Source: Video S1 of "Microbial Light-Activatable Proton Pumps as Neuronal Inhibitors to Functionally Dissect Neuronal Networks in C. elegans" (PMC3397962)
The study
The authors express microbial light-driven ion pumps (NpHR, Arch, Mac) in muscles or neurons of the nematode C. elegans and test them as optogenetic hyperpolarizers, using behaviour and electrophysiology.

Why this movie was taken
It belongs to the first tests of the pumps in body wall muscle. The strain, ZX936, is lite-1(ce314) and carries Mac::GFP, a fungal outward proton pump, under the muscle promoter myo-3; Pelt-2::mCherry is a co-injected transgene. Worms were raised with the cofactor all-trans retinal. A title card comes first. Then the upper panel shows one young adult worm in greyscale (fluorescence is not displayed), and the lower panel plots body length (%) from automated video analysis as a red trace against time (axis 0 to 40 s). Green bars mark whole-field yellow-green light (540–580 nm, 0.96 mW/mm2): 10 pulses of 1.5 s, 1.5 s apart. No scale bar is visible in the frames supplied. Whether the trace is drawn progressively is not stated.

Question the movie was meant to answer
Does body length change when Mac in body wall muscle is illuminated, in which direction, and is any response consistent across pulses?

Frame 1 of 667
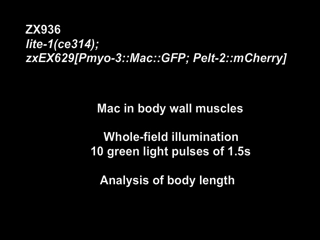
The system is the body wall muscle of *C. elegans*, which sets the worm's length as well as its bends. In the adult, 95 muscle cells run lengthwise in four quadrants, anchored through the hypodermis to an elastic cuticle around a pressurised body. Cholinergic motor neurons depolarise the muscle, letting calcium enter and drive contraction, while GABA neurons inhibit the muscle on the opposite side. Because the muscle normally holds some resting tone, a worm whose muscles all relax together should lengthen slightly, and one whose muscles all contract should shorten.

The myo-3 promoter places Mac in these muscle cells. With retinal bound, Mac should export protons under green light, an outward current that hyperpolarises the membrane, closes voltage-gated calcium channels and lowers tone. The prediction is elongation during each pulse and recovery in the dark. The lite-1 mutation removes a major photoreceptor for light avoidance, so a response is less likely to be an escape reflex; Pelt-2::mCherry marks the intestine and should not affect muscle.

No worm is in view yet: the title card only states the genotype, the ten 1.5 s pulses and the length readout, so the muscle's baseline state and its response are still unknown.

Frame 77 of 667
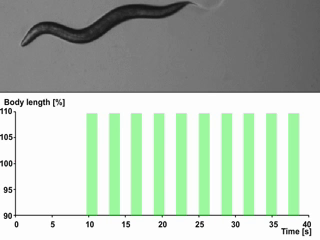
Before any light pulse, the body wall muscle appears to be under normal motor control. The young adult holds a smooth S-shaped posture, with bends alternating along the body, so muscle on one side is shortened where the opposite side is stretched. In other work, cholinergic excitation on one side paired with GABA inhibition across from it produces this pattern. The paler, blunter end is probably the head, and the fine taper is the tail. A curved track in the agar behind the tail suggests recent forward crawling, though a single frame cannot show movement.

The plot has no clear length trace yet and the first pulse begins near 10 s, so Mac should be essentially inactive and the muscle at its resting tone. This dark period lets the worm serve as its own baseline. Bending alone should change length along the midline little, whereas a shared change in tone on both sides should alter it.

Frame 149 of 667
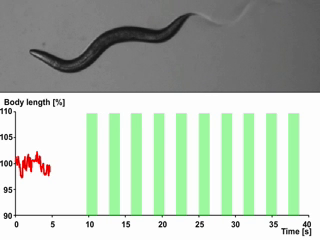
The motor circuit is driving forward crawling, confirming the head and direction tentatively assigned earlier. The head swings from side to side, new bends form behind it and pass tailward, and the track left in the agar lengthens behind the tail. A full head swing takes roughly 3 s on the plot's clock. Local muscle shortening therefore travels along the body, probably through the alternating excitation and inhibition already described, with stretch feedback between neighbouring segments helping it spread, as other work suggests.

Overall tone stays near baseline: before any light, body length wavers between about 97 and 102% without a sustained shift, even while the bends move. The quick jitter is probably mostly error in tracing the outline or its tips, although small real changes in tone cannot be excluded. A response to Mac activation must therefore stand out from a few percent of variation, or recur in time with the pulses, to be convincing.

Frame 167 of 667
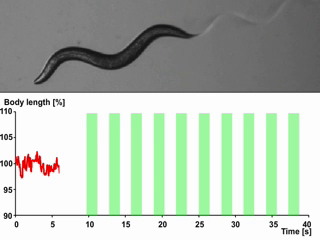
The motor circuit starts a new bend at the head and passes the existing ones tailward, still without light. Within about 1.3 s the head swings to the opposite side, its curve deepens and spreads into the neck, and the tip then begins to turn back. The old neck bend is now near mid-body, and the mid-body bend approaches the tail. Nearly half an undulation has passed, which fits the earlier estimate of about 3 s per full cycle.

The bends stay almost fixed relative to the curves in the track while the body slides through them. The muscle wave therefore runs backward along the body about as fast as the worm advances, with little slip, probably because the agar groove resists sideways motion.

Shared tone shows no sustained change: length briefly reaches about 101% and returns to about 98%, within the dark baseline. Vigorous bending thus leaves midline length largely unchanged, supporting length as a readout of muscle tone on both sides.

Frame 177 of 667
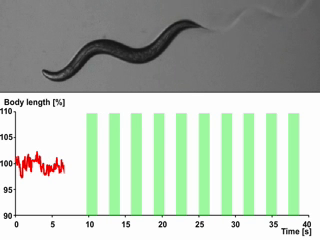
The head motor circuit completes the reversal that was just beginning, bending the head toward the opposite side. The head is nearly straight at first, then the tip hooks over within about half a second and a new curve forms just behind it. Dorsal and ventral head muscles have therefore probably exchanged roles, one side shortening as the other relaxes. In other work, head motor neurons such as SMD and RMD drive these swings independently of the travelling body wave, but the movie cannot show which cells are active here.

Behind the head, the older bends move tailward as the worm advances roughly a tenth of its length along its track in about 0.7 s. This steady thrust shows that muscle can still generate force before any light, a baseline against which any weakening by Mac can be judged.

Length rises briefly to just above 100% and falls back to about 98%, so shared tone again shows no sustained shift.

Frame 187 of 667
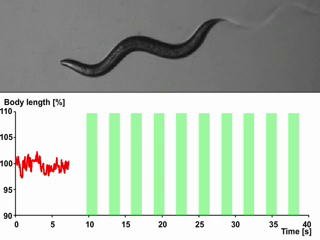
The head muscles now make quick flicks on top of the slower body wave. Within about 0.7 s the hooked tip flattens, hooks over more sharply to the same side, then extends again, while the neck bend behind it persists. Part of the hooking in the previous note was therefore probably a brief flick rather than one smooth swing. In other work, such movements arise from head circuits including RMD neurons and help the animal sample its surroundings; which cells act here is not visible.

Behind the head, the wave keeps driving forward crawling, since the head leads and the tail draws along the track by roughly another tenth of a body length; the apparent backward drift reflects the moving field of view, not a reversal. The bends again stay nearly fixed against the agar.

Length wavers between about 98 and 100.5%, still in the dark, so shared muscle tone is unchanged and even rapid head movements leave the readout within baseline.

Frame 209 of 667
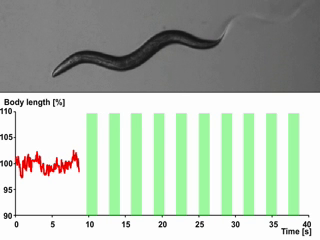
The motor circuit passes through about half another undulation, moving the muscle wave tailward while new activity bends the head to the other side. In about 1.4 s the tip first begins to curl, then hooks sharply, and finally opens out as the curve spreads into the neck. This sequence suggests that head muscle contraction leads and neck muscles follow, probably through motor coupling and stretch feedback. The worm advances about a fifth of its length, close to its average pace in the dark, and the older bends stay nearly fixed on the agar, so propulsion remains effective.

Length climbs to about 102.5% near 8 s, then falls to about 98.5%, still before the first pulse. Mac activation therefore cannot explain this swing. The worm's own midline changes by only about 1% over the same time, so an error in tracing the thin tail against its groove probably accounts for much of it, though a brief change in shared tone cannot be excluded. Because the excursion lasts about as long as a pulse, repeated, pulse-locked changes remain the stronger test.

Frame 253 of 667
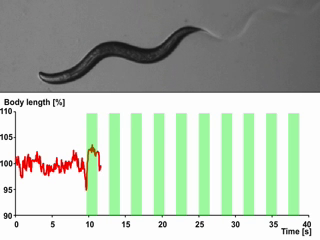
Green light on Mac now appears to relax the body wall muscle and halt crawling, the first response locked to a pulse. As the pulse begins, the hooked head opens and extends within about half a second. The worm then holds nearly the same posture and position until the light ends. Length rises to about 102.5–103.5% and stays raised, as expected if proton export hyperpolarises muscle in all quadrants, lowering calcium entry and tone. The elastic cuticle and internal pressure probably then extend the body, while the agar groove helps keep the passive bends in place.

After light-off, length drops to about 99% within roughly half a second, the head curls to the same side as before, and the tail draws forward again. The motor neurons, which lack Mac, probably kept signalling to muscle that could not respond.

The brief dip to 95% at onset makes the rise look larger; a sharp head bend or tracing error could explain it. A startle pause could stop crawling but would not readily explain lengthening; later pulses must test consistency.

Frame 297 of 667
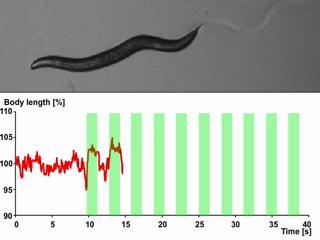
Mac again appears to relax the body wall muscle, so the lengthening recurs in step with a second pulse. In the dark, the head swings to the opposite side and begins to hook back while length dips to about 96.5% and recovers to about 101%, showing that motor control has returned. When the light comes on, the head extends within about half a second and stays nearly straight. Length peaks near 105%, then holds around 102.5–104%.

Forward progress stops, while the mid-body bends flatten and their crest shifts tailward. This refines the earlier note: the agar groove does not fully preserve posture once tone falls, probably because cuticle elasticity and internal pressure straighten the slack body. Little strength therefore remains in the propulsive wave.

After light-off, the head hooks again and length falls to about 98% within roughly half a second, suggesting rapid repolarisation of tone towards its resting state. Two pulses strengthen the case for Mac, but without a no-retinal control, a direct response to light is not fully excluded.

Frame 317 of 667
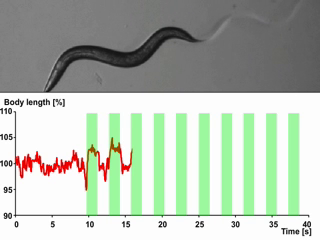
The motor circuit regains control of the muscle in the dark, then Mac appears to start relaxing it again as the third pulse begins. After the second pulse, the head bends further to the side of its earlier hook, this curve spreads into the neck, and the flattened mid-body bends deepen again. The worm advances by about a sixth of its length, so the muscle recovers enough force for propulsion within about a second, probably as Mac stops pumping and calcium entry resumes.

Meanwhile length stays near 98.5–99.5%, although curvature increases. Resting tone therefore seems restored without a large rebound contraction, and bending alone is unlikely to explain the rises under light.

Around light-on, the hooked head opens and length climbs to almost 103% within roughly 0.3 s, a third rise close to pulse onset. The head tip now meets the image edge, but clipping would shorten the measured worm. Whether elongation holds and crawling stops is not yet visible.

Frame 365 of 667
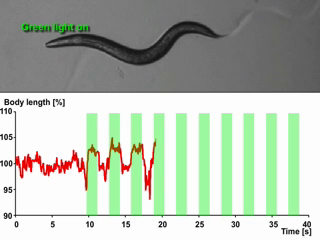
The motor circuit switches into a brief reversal while the muscle is still under Mac's influence. Early in the third pulse the worm holds its posture, with its head tip at the image edge, and plotted length stays near 102–104%, repeating the relaxation. About 0.8 s into the pulse, however, the head begins withdrawing along its own groove while the bends travel toward the head. The worm backs up by about a seventh of its length, nearly all of it before the light label goes off. The head then swings to the other side and forward crawling resumes on a new path. Elongated muscle can therefore still generate some thrust, correcting my suggestion that little propulsion remains.

In other work, AVA and the A-type motor neurons drive reversals, and undisturbed worms also back up briefly now and then (PMC3357435); the trigger here is unknown, perhaps altered body feedback, residual light sensing or chance.

Plotted length then dips to about 93% in the dark. The worm's own midline shortens less, to about 96% for a moment while head and tail are both hooked, and is already back near 99% when the trace is lowest. Most of the dip is therefore probably a tracing error, and any rebound contraction is small and brief. The trace recovers to 101% by the start of the fourth bar, so only the further rise to about 104–105% falls under light.

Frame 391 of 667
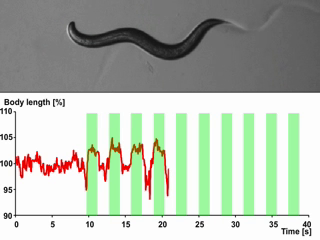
Mac relaxes the body wall muscle through a fourth pulse, but it slows crawling rather than stopping it. The head stays extended and forms no new bend, while the body still slides forward by a little under a tenth of its length under light, about half its average pace before any light. This corrects my suggestion of a complete halt: some contraction survives, probably because hyperpolarisation is partial, and the bends still slide through nearly fixed points on the agar. In other work, Arch in the same muscles likewise slowed worms first and paralysed them only gradually (PMC3357435).

Length peaks near 105%, then sags to about 102% before light-off, in the trace and in the worm's midline alike. The pump current or its effect on tone may decline during illumination, although a similar sag is not clear in every pulse.

As the light goes off, the head curls within about 0.3 s, then hooks sharply as the neck bend deepens, and forward movement picks up only modestly. Plotted length plunges to about 94% and rebounds to 99% while the hook is still tightening, but the midline shortens only to about 98%. The plunge is therefore mostly a tracing error, probably at the hooked head, with at most a slight rebound contraction.

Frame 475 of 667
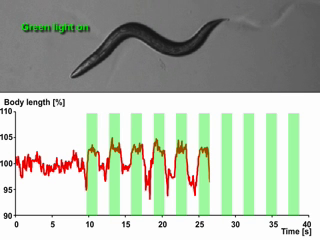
Mac relaxes the body wall muscle through the fifth and sixth pulses, holding plotted length near 101–104% and 102–103%, so elongation has accompanied all six. In the fifth, the hooked head opens and the worm backs up by roughly a sixth to a fifth of its length, carrying its tail out of the groove, until about when the light goes off. This second reversal confirms that lengthened muscle can still generate thrust; its trigger remains unknown.

In the dark the head then bends to the opposite side and forward crawling resumes on a new path. Under the sixth pulse the head straightens, the midline lengthens to about 103% and the worm only creeps forward.

Plotted length stays near 96–97% for much of the dark gap after the fifth pulse, dipping to 94%. The worm itself does not stay that short: its midline is near 97% as the light goes off with the head hooked, but is back at 99–100% within about half a second. Muscle tone therefore returns to about its resting level, and the sustained undershoot is probably a tracing error, perhaps caused by the new posture, rather than rebound contraction. The trace now falls to 96.5% just ahead of the worm, which is only starting to shorten, so sub-second latencies are uncertain.

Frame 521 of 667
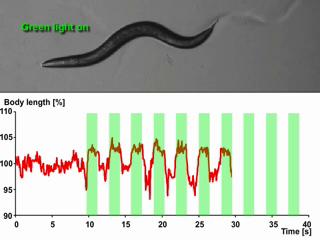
Mac relaxes the body wall muscle through a seventh pulse, and the lengthening is plain in the worm itself. As the light goes off after the sixth pulse, tone returns within about half a second: the straight head and neck bend and the tail draws forward, while length sits near 96.5–99%. Crawling then almost stalls for the rest of the dark gap, so the motor circuit does not drive vigorous propulsion every time the muscle recovers.

When the light returns, the head pushes forward while the tail stays nearly in place for most of the pulse, and the neck and mid-body bends flatten. The midline, which follows the bends, lengthens to about 103–104%, so straightening alone cannot explain the change and slackening muscle along the body fits best. Plotted length reaches about 103%, then sags to about 102%, and no reversal occurs.

The worm begins to lengthen about 0.2 s before the light label appears, so the label probably lags the light slightly and the worm need not be anticipating it. The trace then falls to about 97.5% while the midline is still near 103%. The plot therefore probably also runs ahead of the video by about a quarter of a second here.

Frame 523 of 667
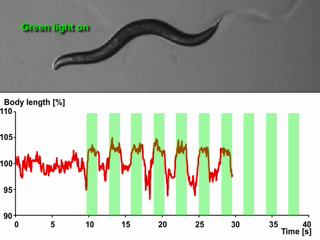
The head muscle starts to regain force at the very end of the seventh pulse. Within about 0.15 s the nearly straight head bends sharply to one side at its tip, and the tip draws back by a few percent of body length. Judged against a mark on the agar, the mid-body bends and the tail have not moved, so this is a local contraction rather than a reversal or renewed crawling. Probably the head motor neurons, which lack Mac, were already signalling, and muscle on one side responded as hyperpolarisation ended.

The light label is still on, but the trace has reached the end of its bar. A label lagging light-off by a frame or two is the simplest reading, although head muscle escaping Mac's block late in the pulse is possible.

Length stays near 97.5% throughout; its fall was drawn before the curl appeared. This supports the plot running ahead of the video, and makes it unsafe to time recovery of tone from the trace alone.

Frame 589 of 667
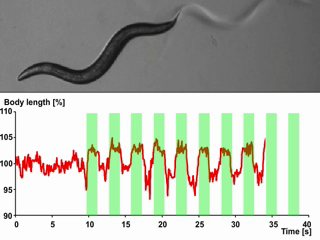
Mac probably relaxes the body wall muscle through an eighth pulse, with plotted length near 102–104% and no clear fading of the response across the series. In the dark beforehand, the head curl deepens into the neck and the tail draws forward by nearly a fifth of a body length. The motor circuit therefore regains effective thrust, unlike in the previous, almost stalled gap.

Under light, the neck straightens, no new head bend forms, and the worm advances by less than a tenth of its length. Its head tip lies just beyond the image edge throughout, so this elongation rests on the trace alone. Length does not sag late in this pulse, which weakens the idea that Mac's effect regularly declines within 1.5 s. After light-off, the head swings strongly to the opposite side, that bend passes into the neck, and crawling speeds up about threefold, to a fifth of a body length within 1.3 s, while length falls to about 96–98%.

The trace now jumps to nearly 105% before the ninth light label, while the worm still holds clear bends and its midline has only begun to lengthen. The plot's lead probably explains this, so a ninth relaxation is scarcely visible yet in the worm itself.

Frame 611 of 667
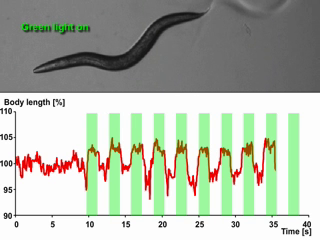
Mac relaxes the body wall muscle through the ninth pulse, and the worm now shows the lengthening that the trace had drawn ahead of it. Against a mark on the agar, the head moves forward by nearly a tenth of body length, mostly in the first half of the pulse, while the tail follows by about half as much. The midline itself lengthens to about 103%. The curved head and neck straighten most, the rear bend becomes somewhat shallower, the mid-body bend changes little, and no new head bend forms. Slackening muscle probably lets cuticle elasticity and internal pressure extend the body, while slow creeping accounts for the tail's advance.

Plotted length holds between about 102 and 105%, as high as in earlier pulses, so neither pump nor muscle shows clear fatigue. No reversal occurs; backing up is therefore an occasional behaviour, not part of Mac's regular effect.

The final fall to about 98.5% comes while the worm is still straight-headed under light and its midline is still at 103%, which again fits the plot's lead; recovery of tone is not yet visible.

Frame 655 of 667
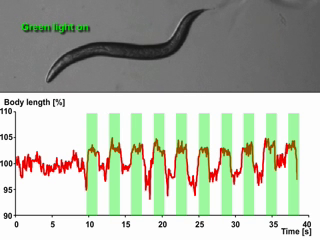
Mac relaxes the body wall muscle through a tenth pulse, so elongation has accompanied every pulse in the series. In the dark gap, the motor circuit first regains the muscle: within about half a second the head bends to one side and the flattened body bends deepen, then the tip hooks to the opposite side. When the light returns, this hook opens and the two bends in the front half flatten almost completely within about half a second. The worm then stays nearly in place without reversing, keeping a shallow head curve and its rear bend, so low tone removes active bends without fully straightening the body.

Length holds near 102.5–104.5%, with no fading. In the preceding gap it stayed near 98.5–102%, so rebound contraction is not a regular aftermath of pumping. The final drop to 97% again precedes visible recovery, as the plot's lead predicts. Mac-driven relaxation fits best, although no retinal-free control is shown.

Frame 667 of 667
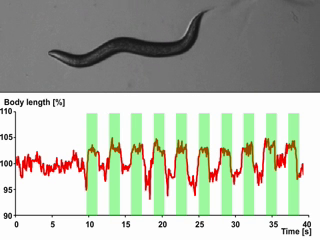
Body wall muscle regains tone after the tenth pulse, closing the last relaxation cycle. At the very end of the light label, the head tip hooks to the side opposite its shallow curve. Within about half a second this bend spreads into the neck, and the mid-body and rear bends deepen again. Against marks on the agar, the tail then draws forward by about a twentieth of a body length, so thrust is returning as well as posture. The motor neurons probably kept signalling, and the muscle could answer once Mac stopped hyperpolarising it.

Length stays near 97–98%, then touches 100%, with no deep undershoot. Its fall was drawn about a quarter of a second before the hook, again fitting the plot's lead.

Across the movie, all ten pulses lengthened the worm, usually to 102–105% of baseline, and each lengthening reversed quickly, while crawling effects varied. This strongly supports Mac-driven relaxation, although retinal dependence and membrane voltage are not tested here.

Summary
Body wall muscle holds a resting tone that sets the worm's length, while motor neurons add alternating dorsal and ventral contractions for crawling. Before about 9.7 s, in the dark, the worm crawled forward at about 0.15 body lengths per second with roughly one undulation every 3 s, and plotted length stayed mostly at 97–102%. During each of ten pulses (about 9.7–38.7 s), plotted length rose to a plateau of about 102–105%, head hooks opened and body bends often flattened. The likely chain is that Mac exports protons, muscle hyperpolarises, calcium entry falls, and cuticle elasticity and internal pressure extend the slackened body; voltage and calcium were not shown. Crawling usually slowed, from nearly stopped (pulses one, two and ten) to about half its former speed (pulse four), but the worm reversed by about a seventh to a fifth of its length during the third and fifth pulses. As the light ended, length fell within about half a second, the head bent and thrust usually returned, although crawling nearly stalled after the sixth pulse. At about 39 s, after the last pulse, length was again 97–100%.

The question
Yes: body length increases under light, by roughly 2–5%, and the direction is the same in all ten pulses. The movie answers this clearly for this worm. Frame 187 shows the dark baseline, frame 317 the first two plateaus, frame 523 seven and frame 667 all ten, without clear fading. The worm itself supports the trace: its midline, which does not depend on bending, lengthens to about 103–105% in pulses one, two, four, six, seven, nine and ten (see frames 237, 287, 521, 611 and 655). The head is partly out of view in pulses three and eight and crossed by the light label in pulse five, so those three rest on the trace. In other work, light-gated chloride channels that hyperpolarise the same muscles lengthened worms by a similar 4.5–5% (PMC5794093). The cause is answered only partly: relaxation by Mac fits best, but one animal without retinal-free or Mac-free controls cannot exclude a direct light effect. The trace starts in step with the video but comes to lead it by about 0.3 s in later pulses, and the light label seems slightly late, so exact latencies are unsafe.

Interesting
1. The deep dips after light are mostly not in the worm. Plotted length fell to 93–94% after pulses three, four and five, but the midline shortened only to about 96–98%, briefly and with the head hooked, and was back at 99–100% within about half a second. Tracing error at hooked or displaced ends is the simplest explanation; a small rebound contraction remains possible. Confidence: moderate. Test: muscle calcium imaging or voltage recording, varying pulse length.

2. The worm reversed during pulses three and five. The reversals are clear, but their link to light is uncertain, with two cases in ten, and freely moving worms also back up briefly without stimulation (PMC3357435). Altered proprioceptive feedback or residual light sensing could trigger the reversal circuit. Test: compare reversal rates with and without retinal, while imaging AVA.

3. Relaxation is incomplete, and recovery often appears first at the head. Shallow bends and creeping persisted under light, while the head tip curled near light-off before the mid-body moved (frame 523). With Arch in the same muscles, worms likewise slowed before they stopped (PMC3357435). Head muscle may receive stronger drive or carry less Mac. Confidence: moderate for the pattern, low for the cause. Test: map Mac::GFP and calcium along the body across light intensities.

